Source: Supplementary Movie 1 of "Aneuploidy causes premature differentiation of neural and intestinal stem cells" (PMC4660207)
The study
The authors use Drosophila mutants with chromosome number errors to ask what an abnormal chromosome content does to stem cells and tissues, mainly in the larval brain. One mutant combines extra centrosomes (Sak overexpression) with loss of the checkpoint protein Mad2.

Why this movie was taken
It is the wild-type (WT) control for live imaging of mitosis in neuroblasts (neural stem cells) of the central brain. Brains were dissected from mid third-instar larvae and filmed in culture medium by spinning disc microscopy. Histone 2B-RFP (red) shows chromosomes; alpha-tubulin-GFP (green) shows microtubules and the mitotic spindle. The large top panel is the merge; below, in grey, are Histone-RFP (left) and tubulin-GFP (right). Other cells surround the neuroblast. Stacks with 1 µm steps were taken every 30 or 60 s; which interval applies here is not stated. No clock is visible in the first frame; the last reads 23:30, probably min:s. No scale bar is visible in the first and last frames.

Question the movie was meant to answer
How do the spindle and chromosomes behave over time in a normal neuroblast, and what is the outcome?

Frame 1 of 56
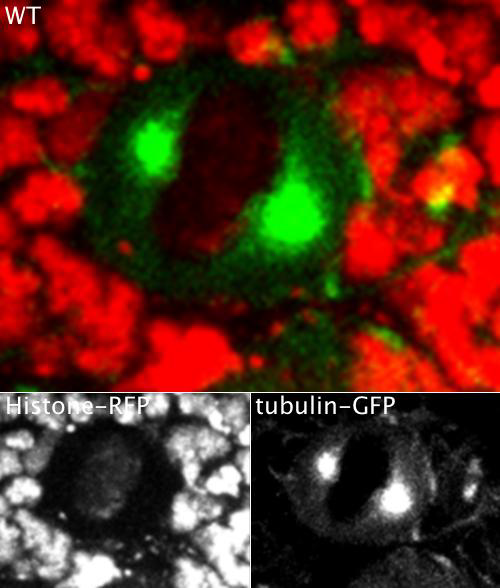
The large central cell is a neuroblast, a neural stem cell that in larval brains normally divides asymmetrically, renewing itself and budding off a small ganglion mother cell that goes on to make neurons or glia. The compact, histone-bright nuclei packed around it are probably mostly its progeny and other neural cells. To divide accurately, the neuroblast needs two centrosomes to organise a bipolar spindle, and a checkpoint involving Mad2 that delays anaphase until the kinetochores are attached. The mutants in this study disturb both, so this wild-type cell sets the reference for spindle shape, chromosome alignment, segregation and timing.

The neuroblast now appears to be in prophase. Two tubulin-rich asters already sit on nearly opposite sides of the nucleus, so the centrosomes have separated and are nucleating microtubules strongly. The nucleus still excludes tubulin, which indicates that its envelope remains a working barrier and that no spindle has formed. Its Histone-RFP is dim and slightly mottled, consistent with chromatin spread through a large nucleus and only beginning to condense. One aster is clearly larger; in other work on fly neuroblasts the apical centrosome is the more active, so this may mark the future stem-cell side, although focal depth could contribute. A small neighbour with tubulin foci against compact chromatin may also be in mitosis.

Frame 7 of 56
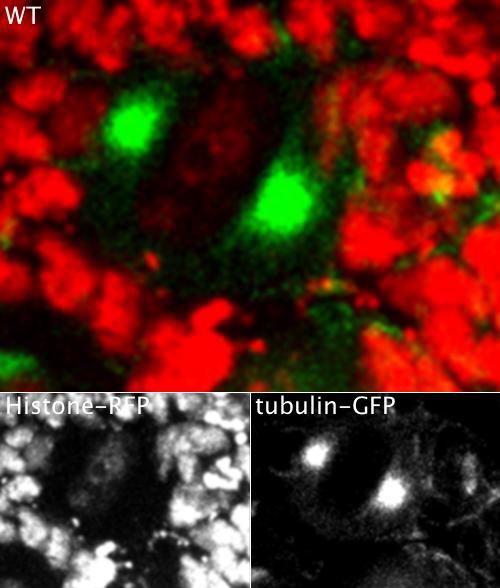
The neuroblast is still in prophase, holding its spindle poles apart and condensing its chromosomes before the nuclear envelope gives way. The two asters sit about a tenth farther apart, still facing each other across the nucleus; motors and astral microtubules probably push and pull them there. The smaller aster gains a little on its partner at the very start, then stays at roughly 0.6 of its area while both rise and fall in brightness together. Steady growth of the smaller one is therefore not shown, although the weaker, basal centrosome of other fly neuroblasts does mature in prophase (PMC7433902). My suggestion that the larger aster marks the future stem-cell side still stands, with focal depth as the main caveat.

Inside the nucleus, Histone-RFP is becoming patchier, with small brighter clumps and a rounded histone-poor area that could be the nucleolus. This fits gradual condensation, although the signal is weak. Tubulin remains excluded and no fibres cross the nucleus, so the envelope still appears to keep the microtubules from the chromosomes. The cytoplasmic tubulin looks fainter by the end, possibly from a focus change.

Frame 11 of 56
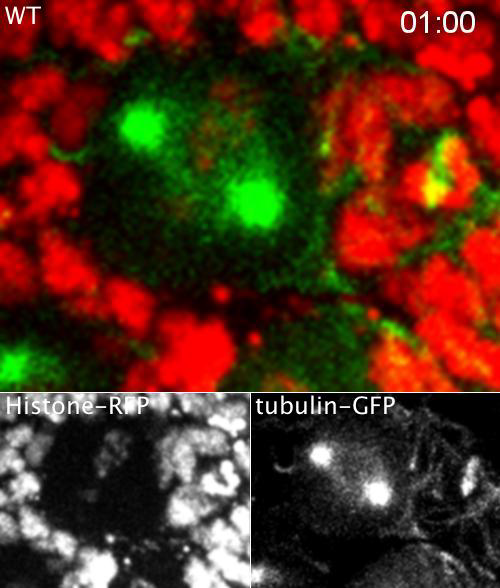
The neuroblast has lost its nuclear barrier, the step usually called nuclear envelope breakdown, and entered prometaphase. At 00:00 tubulin fills the formerly dark nucleus and mixes with the chromosomes, so free tubulin, and soon microtubules, can reach them. The change lies in where tubulin is relative to the nucleus, so the overall dimming just beforehand does not explain it. The clock starts here and advances 30 s per frame, so this cell was imaged every 30 s and its time zero is this loss of the barrier. The envelope itself need not vanish: in other larval neuroblasts the nuclear pores disassemble, but a lamina and fenestrated membranes persist around the spindle (PMC8491657). None of these is labelled here.

Over the next minute the two asters move closer together, and tubulin begins to concentrate between them. The poles are probably being drawn inward as the nucleus between them softens and microtubules from each side start to interact and capture kinetochores. Histone-RFP has tightened into clumps, consistent with further condensation. Most lie on one side of the pole-to-pole axis, with a smaller patch on the other and no metaphase plate yet.

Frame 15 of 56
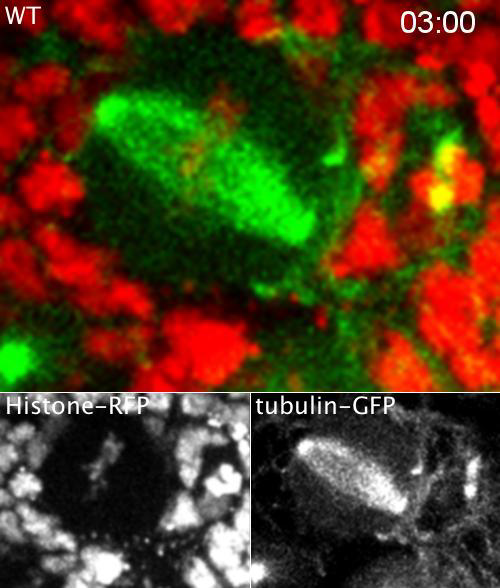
The neuroblast has assembled a bipolar spindle and is drawing its chromosomes toward the equator, reaching late prometaphase by 03:00. The poles' earlier approach has reversed: they separate quickly from 01:00 to 02:30, then slow as the spindle nears its working length, now about two-thirds longer than at 01:00. Sliding of antiparallel microtubules by kinesin-5 motors and pulling by cortical dynein probably drive this, with slowing as forces approach balance. Tubulin fills the space between the poles as the bright asters shrink to compact tips, so polymerisation has probably shifted from astral arrays to spindle fibres.

The scattered Histone-RFP clumps have gathered into a ragged band roughly perpendicular to the spindle, as expected when kinetochores attach to both poles and motors move chromosomes inward. The band is still uneven, with some chromatin beyond the densest fibres, so the plate is not yet tight. There is no sister separation; Mad2-dependent checkpoint signalling probably persists, but this movie does not report it.

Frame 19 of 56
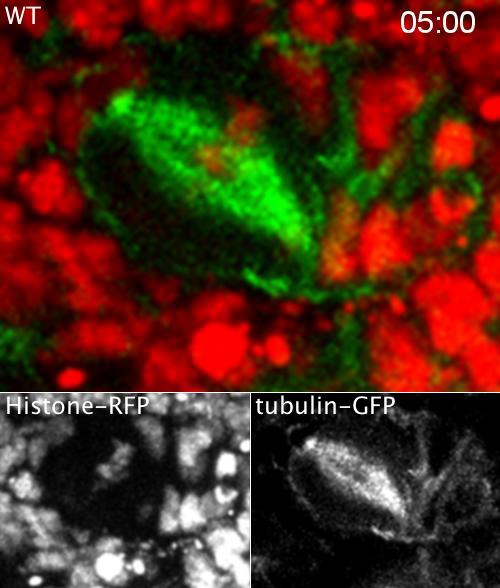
The neuroblast has reached metaphase, or very nearly so, and is holding its chromosomes at the spindle equator. The ragged chromatin draws into a more compact band across the spindle by 04:00, while pole-to-pole length changes little, so the rapid elongation has given way to a near-steady length. Balanced kinetochore pulling, chromosome-arm pushing and microtubule turnover probably maintain this state. The chromatin looks thicker and lobed by 05:00, but its lobes lie along the plate rather than moving toward opposite poles, so anaphase has not begun.

Tubulin also becomes clearer along the cell edge from 04:30. Astral microtubules contacting the cortex could help anchor and orient the spindle, but neighbouring or glial processes coming into focus could look the same; a focal shift probably also blurs one pole.

The small mitotic neighbour's chromatin lengthens between its two tubulin foci and appears as two masses by 04:30. This suggests anaphase, although the foci also fade, so drift through focus remains possible.

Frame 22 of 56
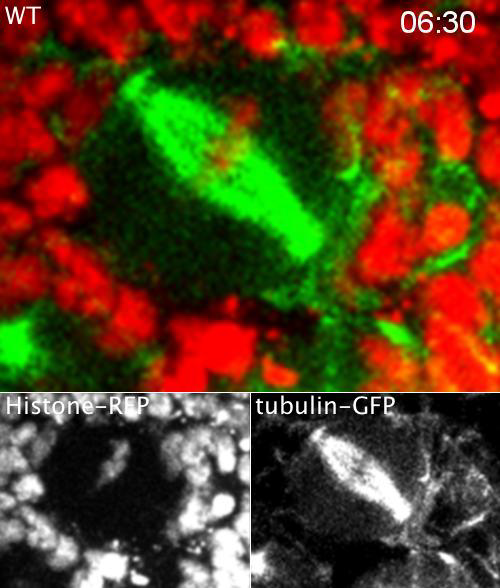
The neuroblast is holding in metaphase, with its chromosomes still together at the spindle equator six and a half minutes after envelope breakdown. Pole-to-pole length barely changes and no chromatin leaves the plate for either pole, so sister chromatids appear to remain joined. A histone patch beside one pole brightens until 06:00 and is gone at 06:30; it is probably a neighbour's nucleus entering the optical section rather than a stray chromosome, because the plate loses no signal as it grows. The lobed chromatin looks like a narrower, more continuous band by 06:30. The last chromosomes may be settling into the plate as opposing kinetochore fibres come under balanced tension, although a different optical section could also make it look thinner. This pause probably gives the cell time to correct faulty attachments and silence the checkpoint. In other wild-type neuroblasts, Mad2 leaves the kinetochores about 1.8 minutes before anaphase (PMC4660220); nothing here labels that step.

The spindle's abrupt brightening at 06:30 should not be read as a burst of microtubule assembly, because the surrounding nuclei change at the same step, indicating a refocus. The tubulin along the cell edge persists until 06:00 and largely disappears with that refocus, so its loss does not show that cortical contacts were released.

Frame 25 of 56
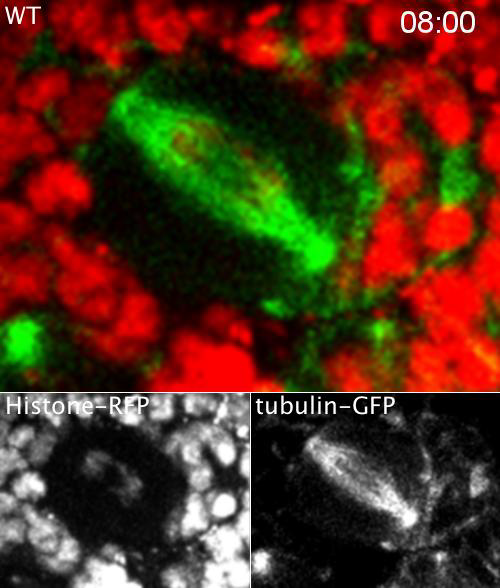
The neuroblast has entered anaphase, with the sister chromatids parting between 07:30 and 08:00. The chromatin is still a single band at 07:00 and broadens along the spindle axis at 07:30, possibly the first separation. By 08:00 it forms two masses whose centres are about a third of the spindle length apart. This abrupt, joint release fits anaphase-promoting complex activation, which frees separase to cut cohesin once the checkpoint is satisfied, though none of these is labelled here.

The poles move apart only slightly, so most of this separation is chromosome-to-pole movement (anaphase A), probably driven by kinetochore-fibre shortening. Tubulin now looks sparser between the chromatin masses than toward the poles, as expected when those fibres retreat; the spindle's overall dimming, shared by the cytoplasm, says less. Faint histone signal along one side still links the masses, probably trailing chromosome arms, but it is too early to call it a lasting bridge. No furrow is visible yet.

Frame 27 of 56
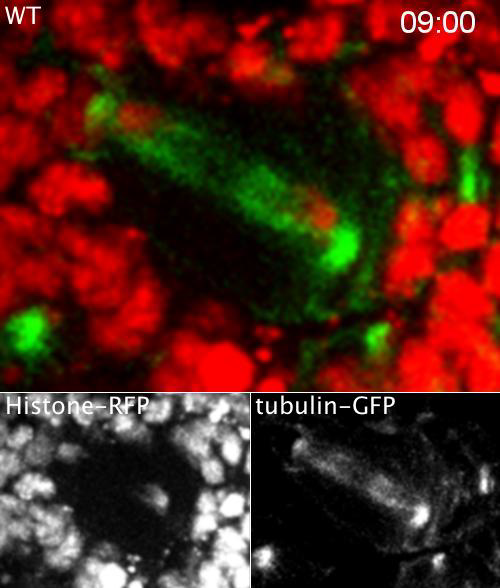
The neuroblast completes its chromosome segregation cleanly and begins stretching its spindle. Between 08:00 and 09:00 the gap between the two chromatin masses more than doubles, fastest in the first half-minute. Each mass roughly halves its distance to its pole, so anaphase A still supplies most of the movement. The poles themselves separate by a little over a tenth, at a similar pace in each half-minute. This is anaphase B, probably driven by midzone sliding and cortical pulling, and it overlaps with anaphase A.

The histone link seen at 08:00 is gone, leaving short tails pointing toward the equator, which supports trailing arms rather than a bridge. Tubulin persists between the masses, probably as the forming central spindle, but no tight midzone or furrow is visible yet. One pole now looks broader and brighter than the other, possibly early spindle asymmetry, although focus could contribute.

The small mitotic neighbour's tubulin narrows from a broad patch to a compact bar between two nuclei, which look like its separated chromatin masses. This suggests central-spindle compaction during cytokinesis and supports its earlier anaphase.

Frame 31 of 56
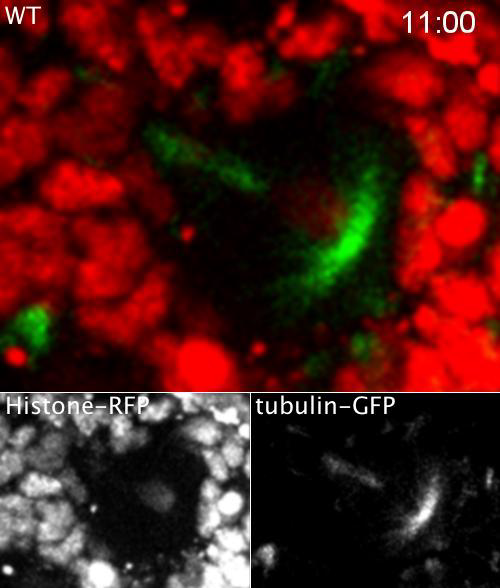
The neuroblast has moved into telophase and is dividing asymmetrically, compacting its central spindle while the stem-cell side rebuilds its interphase-like microtubules and nucleus. From 09:30 the tubulin between the segregated chromatin forms two bundles with a darker gap, which narrow into a thin rod by 11:00. This probably reflects antiparallel bundling by centralspindlin and Feo/PRC1, plus squeezing by an actomyosin ring. With no membrane marker the furrow is only inferred, but the cytoplasmic tubulin tapers toward the rod, which lies nearer the small-daughter side.

In the large daughter, the compact pole spreads into a broad crescent capping the nucleus, while the opposite pole fades to thin strands. This supports real pole asymmetry, as I suspected at 09:00; in other fly neuroblasts the retained apical centrosome is stronger. The large daughter's Histone-RFP mass rounds, swells and dims while neighbouring nuclei stay bright, indicating decondensation and probably resealing of the nuclear envelope. The small daughter's chromatin reaches the cell edge and becomes hard to separate from an overlapping neighbour. No lagging chromatin lies between them. A small histone-bright spot nearing the rod came from outside the spindle and resembles others along the cell edge, so it is probably debris near the furrow.

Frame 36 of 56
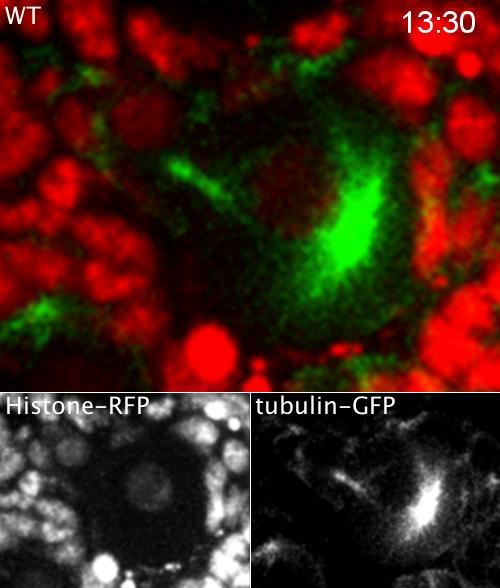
The neuroblast is finishing telophase, rebuilding its nucleus and interphase microtubules while still joined to its small daughter by a midbody-like bundle. The central-spindle rod shortens by nearly half from 11:00 to 13:30 and becomes thin and sharp, probably as the actomyosin ring closes around the antiparallel microtubules. It persists, so abscission is not evident.

The large daughter's nucleus becomes round, about a third wider and dimmer, and shifts away from the retained pole. It excludes tubulin, supporting a resealed envelope with a working barrier that is importing protein as chromatin decondenses. A smaller, round, dim nucleus clears near the rod's other end by 12:30. It emerges where the small daughter's chromatin was last distinct at 09:30, so it is most likely the ganglion mother cell's, although a neighbour overlapped it in between.

The neuroblast's tubulin crescent thickens into a broad aster, with no match beside the smaller nucleus. Tubulin elsewhere brightens too, so focus may exaggerate this. In other fly neuroblasts, Polo keeps the retained centrosome active through interphase, helping align the next division (PMC7433902).

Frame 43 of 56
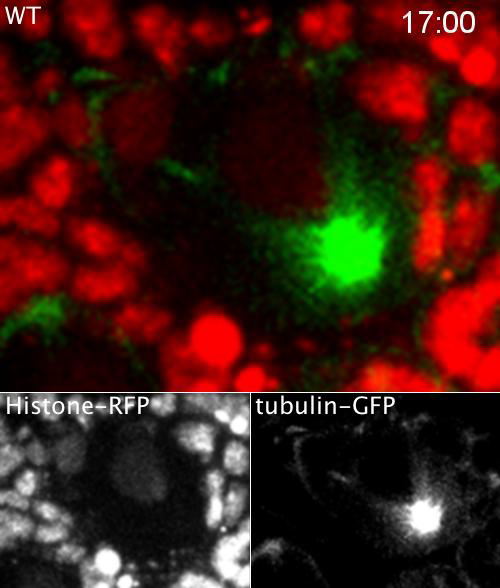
The neuroblast has passed into early interphase, enlarging its nucleus while gathering its microtubules around a single dominant centrosome. The elongated tubulin cap shortens from both ends and becomes a compact, nearly round aster by about 16:30, with fibres still radiating toward the nucleus. The remnant spindle-pole array is probably collapsing onto the retained centrosome, which keeps its pericentriolar material. In other larval neuroblasts the two centrosomes separate in interphase and one loses activity (PMC7433902), but no second aster is visible here.

The nucleus grows by roughly half in area in this section and draws out toward the aster, while its centre moves away from it. It still excludes tubulin, so continued import and chromatin decondensation probably accompany the growth. The candidate ganglion mother cell nucleus gains far less area, though proportionally almost as much, and stays brighter. In other larval neuroblasts this size difference comes from unequal envelope resealing and then unequal access to nuclear membrane supply once the furrow narrows, rather than from cell volume (PMC8491657).

The midbody-like bundle shortens by about a third, mostly before 14:30, and fades after that. Its microtubules are probably disassembling, though focus may contribute; a remnant persists, and abscission cannot be judged without a membrane marker.

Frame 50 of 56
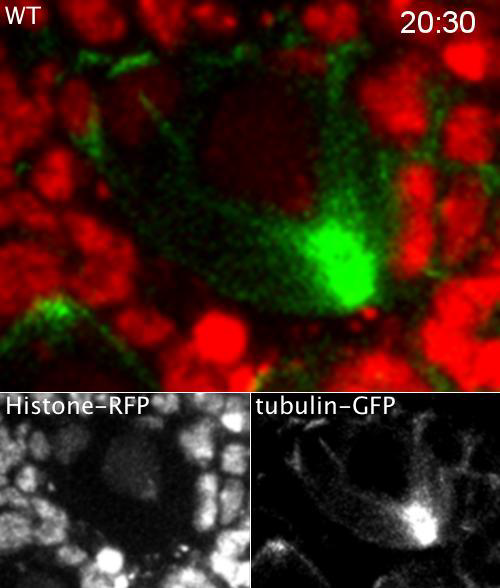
The neuroblast remains in interphase and is reshaping its single microtubule-organising centre at the cortex. The nearly round aster stretches between 17:30 and 19:00 along an axis from the nucleus toward the cell edge farthest from the small daughter, and its outer end comes to abut that edge. By 20:30 the array looks weakly two-lobed. Centriole separation could produce this, but so could cortical pulling on one centrosome, and neither centrioles nor pericentriolar material is labelled. Two distinct asters are not resolved.

Tubulin fibres also spread farther, passing around the nucleus and outlining the cell as they converge on the aster. This probably reflects interphase microtubule growth, although tubulin in neighbouring cells brightens too, so focus contributes. The nucleus still excludes tubulin and has nearly stopped growing. It stays drawn out toward the aster, with a brighter histone patch at that end, probably pericentromeric heterochromatin keeping its anaphase orientation.

The midbody remnant does not simply disappear: a thin tubulin strand shifts steadily toward the candidate ganglion mother cell's nucleus, which dims, and becomes longer than the bundle it seems to follow from. A dissolving midbody should not lengthen, so these may partly be other microtubules at the daughters' border; abscission remains uncertain.

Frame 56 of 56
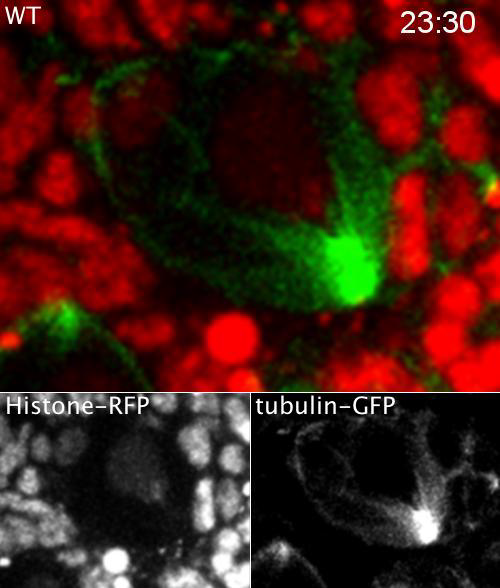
The neuroblast stays in interphase, consolidating its microtubules around one centrosome docked at the cortex. The stretched aster shortens from about 22:00, its inner end drawing back toward the cell edge, and looks rounder until 23:00. At 23:30 it is still longer than wide, with a slight waist, so the two-lobed shape has not clearly gone. It shows best when the tubulin signal is least saturated, so saturation may hide it at other times. Cortical dynein pulling on one array and early centriole separation both remain possible. Tubulin fibres now fan from the aster along both sides of the nucleus, which still excludes tubulin and changes little in size. The brighter histone patch still faces the aster, so this nuclear orientation persists.

The strand beside the candidate ganglion mother cell's nucleus loses definition by 23:30, leaving tubulin mainly around that cell's edge; abscission remains unproven.

This control neuroblast therefore took about 7.5–8 minutes from envelope breakdown to anaphase on a bipolar spindle, slightly longer than the 6–7 minutes to mitotic exit reported for other wild-type neuroblasts (PMC4660220). It separated its chromatin without visible laggards or a lasting bridge, and yielded a large neuroblast with a persistent aster and, most likely, one small daughter. Histone cannot confirm exact chromosome number.

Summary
This neuroblast, a neural stem cell, renews itself by building a symmetric-looking spindle and then dividing unequally. In prophase, two asters already face each other across an intact nucleus that excludes tubulin. At 00:00 the nuclear barrier is lost and tubulin enters. The asters briefly approach, then separate from 01:00 to 02:30 as a bipolar spindle forms, and by 03:00 the chromosomes gather at its equator. They form a compact plate by about 04:00 and hold there, probably until shortly after the Mad2-dependent checkpoint is satisfied. Sister chromatids part between 07:30 and 08:00, moving first toward the poles; the spindle lengthens by a little over a tenth from 08:00 to 09:00. From 09:30 to 11:00 the central spindle narrows to a rod nearer the small-daughter side, implying off-centre cytokinesis. The large daughter keeps a strong aster, re-forms a tubulin-excluding nucleus by 13:30, and enlarges it until about 17:00. By 23:30 its microtubules fan from one aster at the cortex, probably the site that will guide its next division axis.

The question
The movie answers this clearly for spindle behaviour and partly for the outcome. The neuroblast forms one bipolar spindle (frame 15), aligns its chromosomes (frames 19–22), and starts anaphase 7.5–8 minutes after envelope breakdown (frames 24–25). By frame 27 the chromatin masses are well apart, with no visible laggard or lasting bridge; a histone patch by one pole before 06:30 is probably a neighbour's nucleus, and histone spots beside the later rod are probably debris. Frames 31–56 show a large neuroblast re-entering interphase beside a probable ganglion mother cell. That cell's nucleus emerges where the small chromatin mass was last distinct, but a neighbour overlapped it in between. Abscission is unproven, and histone cannot count chromosomes. Checkpoint activity was not measured, and one cell cannot establish normal variation; comparison with the mutants needs more cells.

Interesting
1. The larger prophase aster lies on the side that becomes the stem cell, where the strong aster persists (frames 1, 36, 56), and the pole-to-pole axis turns by less than about 20° from prophase to anaphase. This fits other fly neuroblasts, where a cortically held, more active centrosome sets the axis beforehand (PMC7433902). Confidence is moderate, because the asters are saturated and focus varied. Imaging Centrobin, Polo and aPKC from one interphase to the next would test it.

2. The retained aster stretches toward the cortex from 17:30, looks weakly two-lobed at 20:30, shortens from 22:00, and still has a slight waist at 23:30. Cortical pulling could dock one centrosome, or the centrioles could be separating. The shape change is fairly certain, its cause is not. Centriole and pericentriolar markers, with laser cutting of microtubules or dynein inhibition, would distinguish them.

3. The neuroblast nucleus gains several times more area than the candidate daughter's and ends about 1.8 times wider in this section. Other work ties the difference to membrane supply and reports more than 30-fold in volume (PMC8491657), so the optical section, or the candidate's identity, needs checking. A brighter histone patch faces the aster from 13:30 to 23:30, suggesting that centromeres keep their anaphase orientation. Confidence is moderate for both. Three-dimensional volumes, membrane markers and a CENP-A (Cid) marker would test these ideas.

